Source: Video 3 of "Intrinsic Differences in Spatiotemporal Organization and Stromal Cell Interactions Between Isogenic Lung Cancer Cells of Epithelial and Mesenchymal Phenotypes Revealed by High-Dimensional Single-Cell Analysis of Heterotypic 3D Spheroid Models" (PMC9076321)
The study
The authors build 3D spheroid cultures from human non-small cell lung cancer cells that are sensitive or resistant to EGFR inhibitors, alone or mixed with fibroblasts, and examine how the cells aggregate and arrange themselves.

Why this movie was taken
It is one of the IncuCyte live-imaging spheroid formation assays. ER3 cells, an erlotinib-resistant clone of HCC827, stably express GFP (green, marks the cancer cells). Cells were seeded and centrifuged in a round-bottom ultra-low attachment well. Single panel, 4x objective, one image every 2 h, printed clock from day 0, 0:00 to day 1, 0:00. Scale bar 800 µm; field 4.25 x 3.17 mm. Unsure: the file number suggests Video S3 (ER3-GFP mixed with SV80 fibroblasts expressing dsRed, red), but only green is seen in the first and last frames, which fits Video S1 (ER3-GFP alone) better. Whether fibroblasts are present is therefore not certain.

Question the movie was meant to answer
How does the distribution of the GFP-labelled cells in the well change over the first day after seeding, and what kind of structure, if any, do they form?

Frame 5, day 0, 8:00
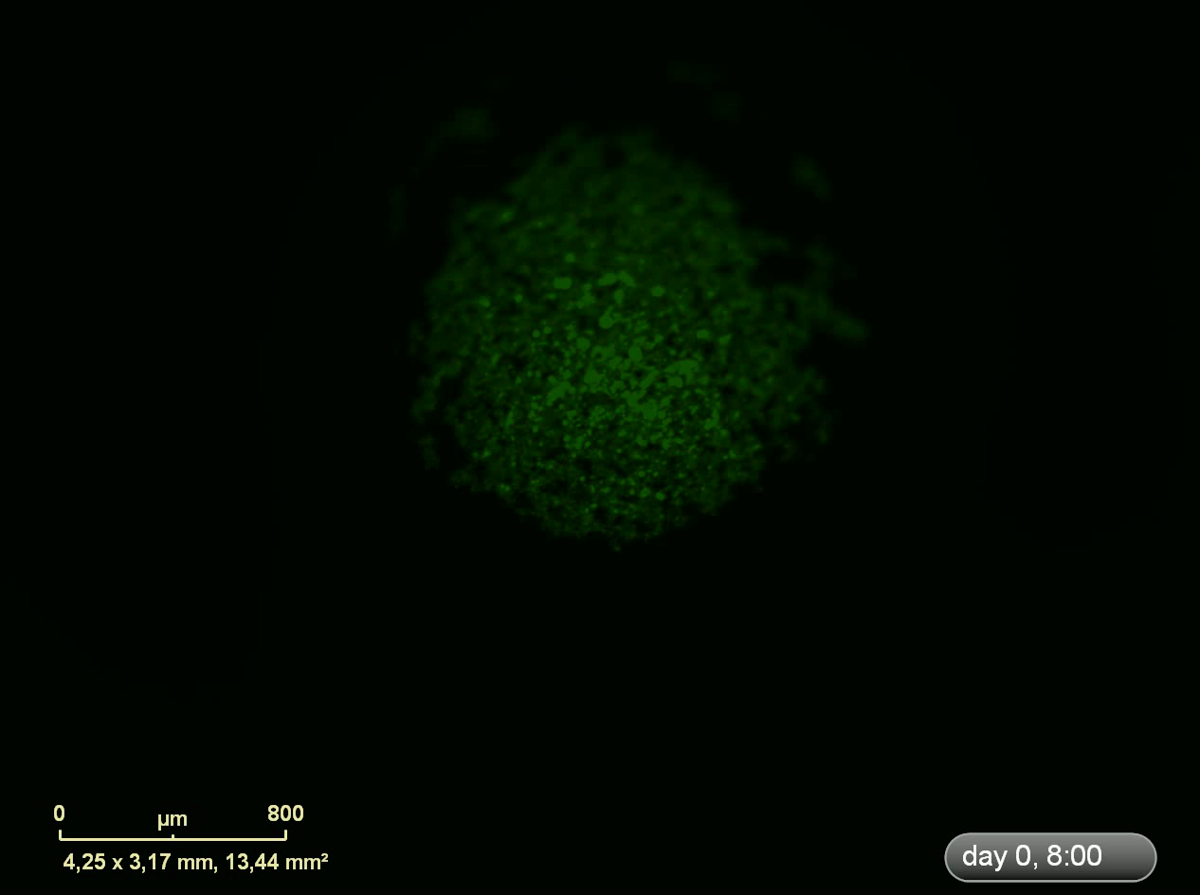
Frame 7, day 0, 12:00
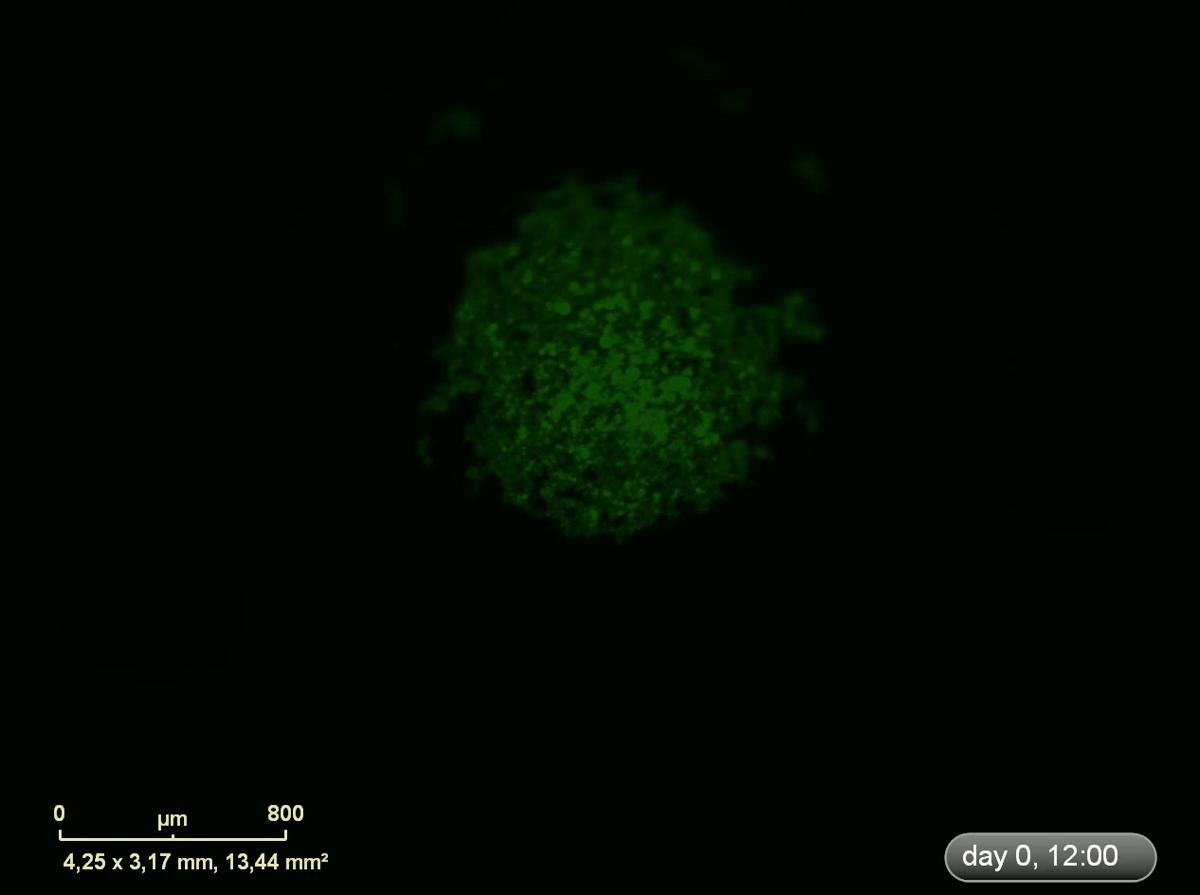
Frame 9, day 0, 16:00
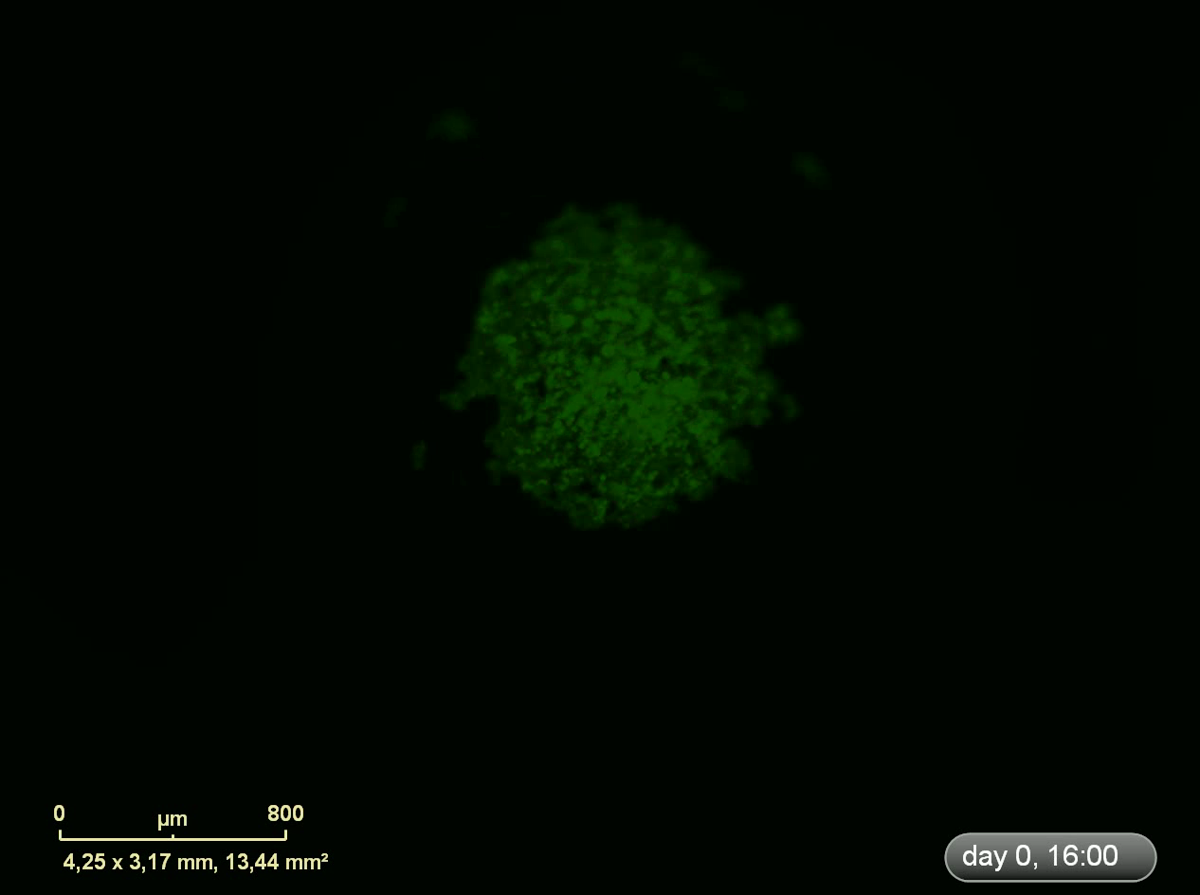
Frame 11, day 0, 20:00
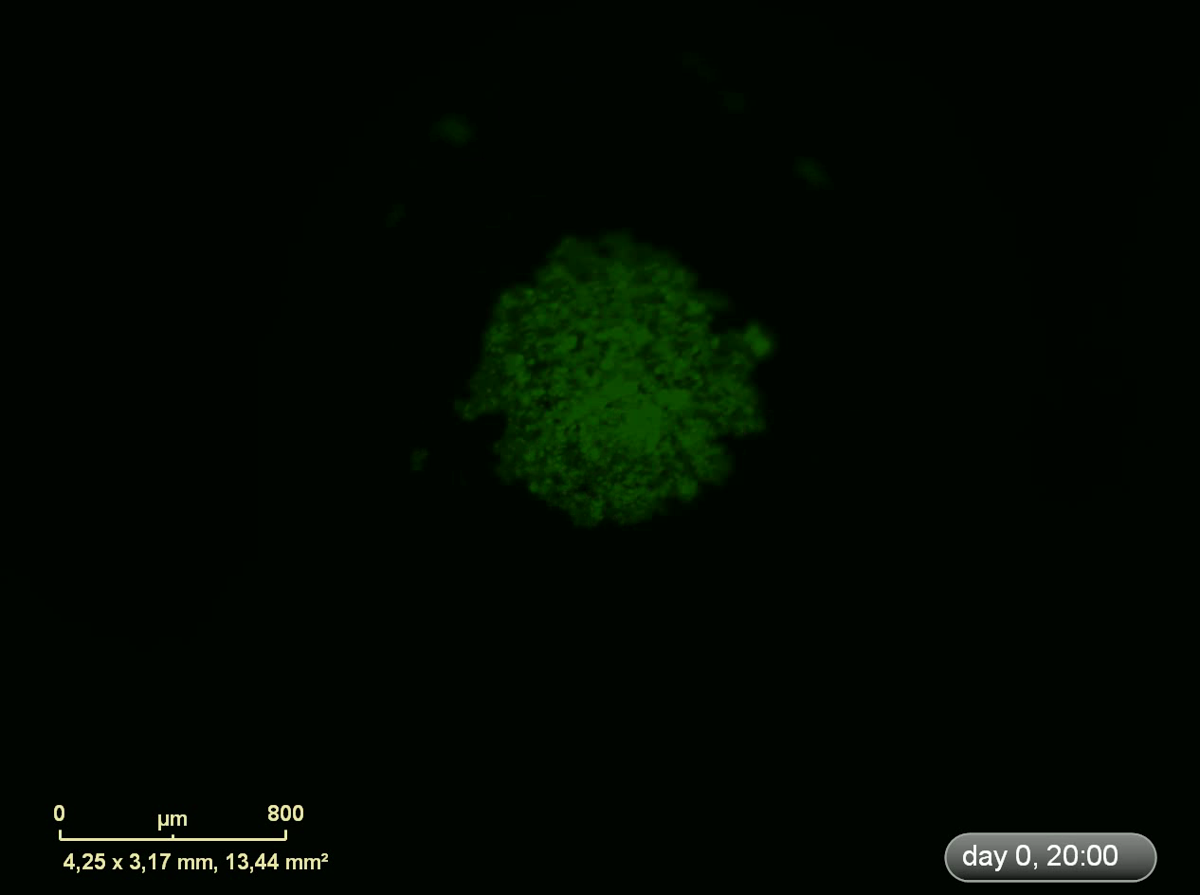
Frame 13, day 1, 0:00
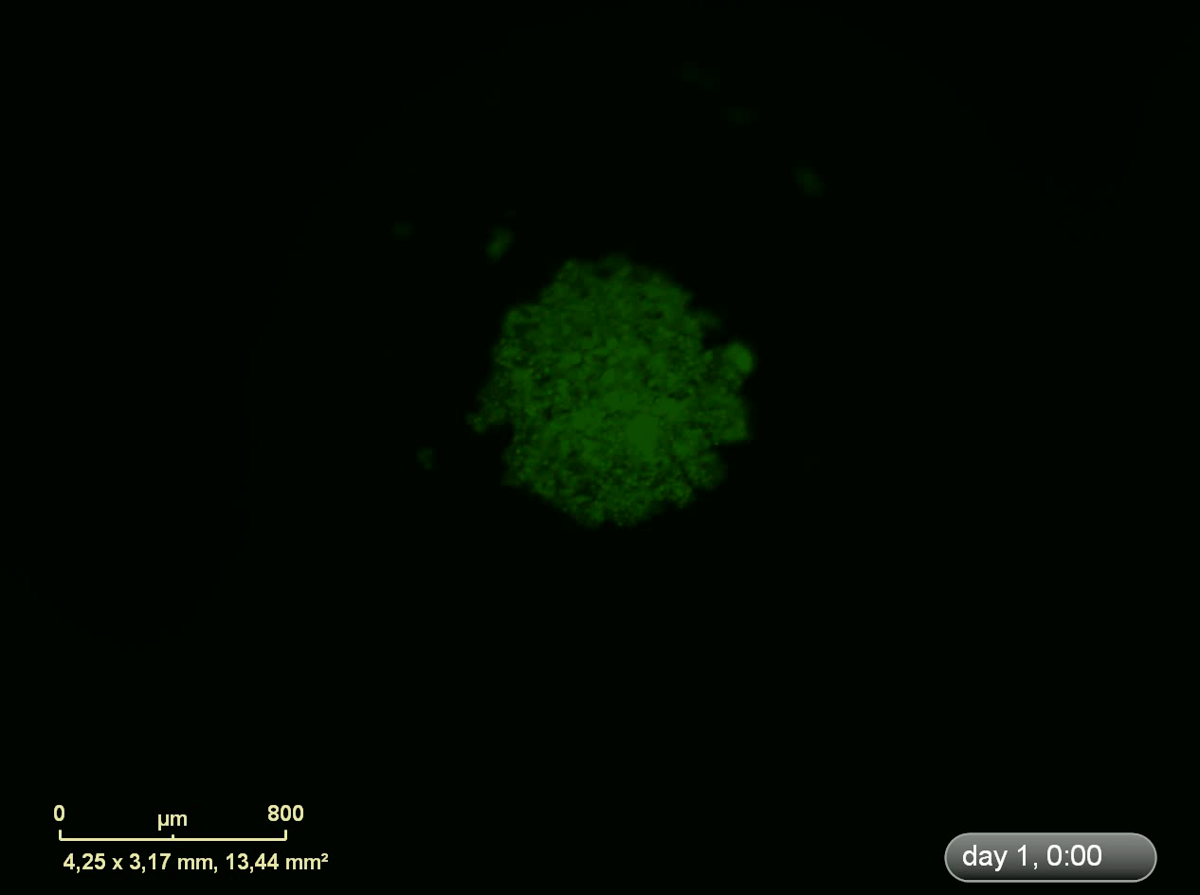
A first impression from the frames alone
The aggregate contracts like a solid network: it shrinks nearly to scale while keeping its irregular outline and internal arrangement. Seen: the body shrinks from about 1.5 mm at 8:00 to 0.96 mm at 24:00, yet flank notches, the side projection, the linked knob and the off-centre clump-rich region stay recognisable in similar relative places. Earlier notes measured nearly equal shortening along both axes, spread through the sheet, at about 5% per 2 h until 20:00. Established: a liquid-like aggregate driven mainly by surface tension rounds its outline and lets cells exchange neighbours, whereas a contractile network with lasting links can shorten throughout and keep its shape. Inference: over this day ER3 behaves more like a contracting active gel with long-lived contacts than a rounding droplet. Slow local smoothing does occur, since one small projection merges into the rim by 20:00. A roughly constant proportional rate over a large change in size would also suggest that the rate is set locally, by cells and contacts, rather than by edge tension.

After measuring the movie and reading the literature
Resistant cancer-cell sheet shrinks almost to scale
In the one well filmed, a loose sheet of drug-resistant lung cancer cells shrank by about a third in width over 16 hours while its patches kept nearly the same relative positions; the cause was not tested, and single cells and fine edge details are not shown to stay in place.

ER3 cells, an erlotinib-resistant, E-cadherin-low clone, settle as a wide thin carpet. The paper calls them loosely adherent and plots a slow fall in covered area. Does the carpet flow like a droplet or shorten like a connected material? The decisive tests (myosin inhibition, sparse labels, 3D, several carpet sizes) are absent, and there is one well.

At patch scale it shortens like a connected material. From 8 to 24 h, 694 of 788 overlapping patches can be followed through every step, against 2.2% in a rotated null. They fit one nearly isotropic scaling, 0.675 by 0.673, R2 0.998, and a run with no assumed scaling agrees. A synthetic series of known scale shows a 3-4% bias. Shrinkage is not perfectly even: the ratio falls from 0.694 at the centre to 0.640 at the rim, while the uniform control stays nearly flat.

Other measurements limit the claim. Unchained matching over 16 h accepts only 173 of 367 patches. Single bright spots are nearly unmatched after 8-16 h (8-10% against 4-5% by chance), so neighbour exchange is open. Large lobes persist (r = 0.89), finer edge features much less (0.49, 0.32), and the unaligned outline is no better than chance. The proportional rate rises to 5.6% per 2 h and falls to 3.2%, so the argument for a locally set rate fails. At 7 days the paper's ER3 culture is in loose clusters (Fig. 4A).

Near-affine shrinkage does not identify a motor. Internal contractility, sintering by adhesion, and edge tension on a compressible sheet can all give it. Gaps close during shrinkage but peak at only 3.9% of area, so cells probably stack or thicken. Gravity alone is unlikely: 0 of 6 detached pieces moved inward by more than 3 px from 8 to 22 h, while 24 of 24 outer attached points moved by more than 20 px, though the radii barely overlap and one piece seems to jump inward at the end.

Fibroblast and mixed wells shrink faster and end rounder, but their fast phase cannot be tracked and the mixed well is partly trackable later. Specificity to ER3 is therefore not shown. Fig. 5A shows another ragged ER3 well by eye.

The nearest opened paper, PMC6361217, gives area kinetics and the need for actin and E-cadherin in other lines. What remains is a displacement map in one well of a mesenchymal-like clone: a measured new case of ordinary compaction, cause unknown.

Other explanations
1) Sintering/adhesion: contacts spread, gaps close, cells stack. For: gaps close during shrinkage. Against as sole cause: resolved gaps are at most 4% of area while area halves. 35%; can coexist with contraction. 2) Edge tension on a compressible sheet: also gives uniform isotropic strain, so near-affine shrinkage does not exclude it. For: rim contracts more, beyond the control. Against: simplest form predicts constant edge speed and the linear fit is worst (AICc 64 v 51 exponential v 46 plateau); rising viscosity could rescue it. 15%. 3) Gravity sliding: after removing common shift, 0 of 6 detached pieces move inward by more than 3 px from 8 to 22 h (five move outward 5-13 px), while all 24 tracked attached points beyond 190 px move inward by more than 20 px. Limits: the pieces lie at 217-278 px and only 1 attached point lies beyond 225 px; and in the last interval one piece appears to jump about 120 px inward, so pieces are not fixed for ever. 7%. 4) Projection, focus or tracking artefact: the uniform control does not create the gradient, but there is a 3-4% scale bias; no z-data. 3%. 5) Fast liquid mixing at block scale: excluded by 88% v 2%; slow single-cell mixing remains open.

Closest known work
NEAREST OPENED: PMC6361217 (passages): time-lapse projected area of HC11, 4T1 and T47D aggregates, split into aggregation, compaction, growth; flat at 24 h in HC11 and 4T1; E-cadherin and actin needed. Same: slow, line-dependent shrinkage of a flat aggregate. Left as new: an internal displacement map (near-affine, graded 31-36%) and partial outline retention in an E-cadherin-low clone. PMC4764591 (opened, passages): extract microtubule networks contract in bulk towards a plateau with nonuniform density; timescale depends on width, so an active material need not have a size-independent rate. Differs: cell-free. PMC6308197 (opened, passages): scaffold-free gingival/ligament-cell rods shorten over 24 h; PI3K inhibitor delays. Differs: moulded, length only. PMC13768457 (opened, passages): MDA-MB-231 peripheral aggregates compact and pull matrix; differs: in gel, tracks matrix. Abstract only, not opened: PMC5007339 (telescopic actomyosin contraction), PMC6018151 (contraction starting at the boundary), PMC7387529 (spheroid fusion beyond liquid drops), PMC8303756 (formation model).

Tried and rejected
Affine scale alone as evidence: rejected, since the rotated null also returns 0.69/0.67 from the starting guess; block survival and the fixed-1.0 run carry the claim. Raw outline correlation: came out no better than null (0.27 v 0.33); aligned version used but also reported as only partial. My earlier statement that attached material sits at similar radii to the detached pieces was too wide and is narrowed. Constant proportional rate: rejected; fits differ by 5 AICc units on 10 correlated points. Outermost gradient points (0.5-0.6) not relied on. First segmentation of other movies hit red background; redone at 45. Fibroblasts in this movie: rejected, faint red follows green, unlike Video_1.

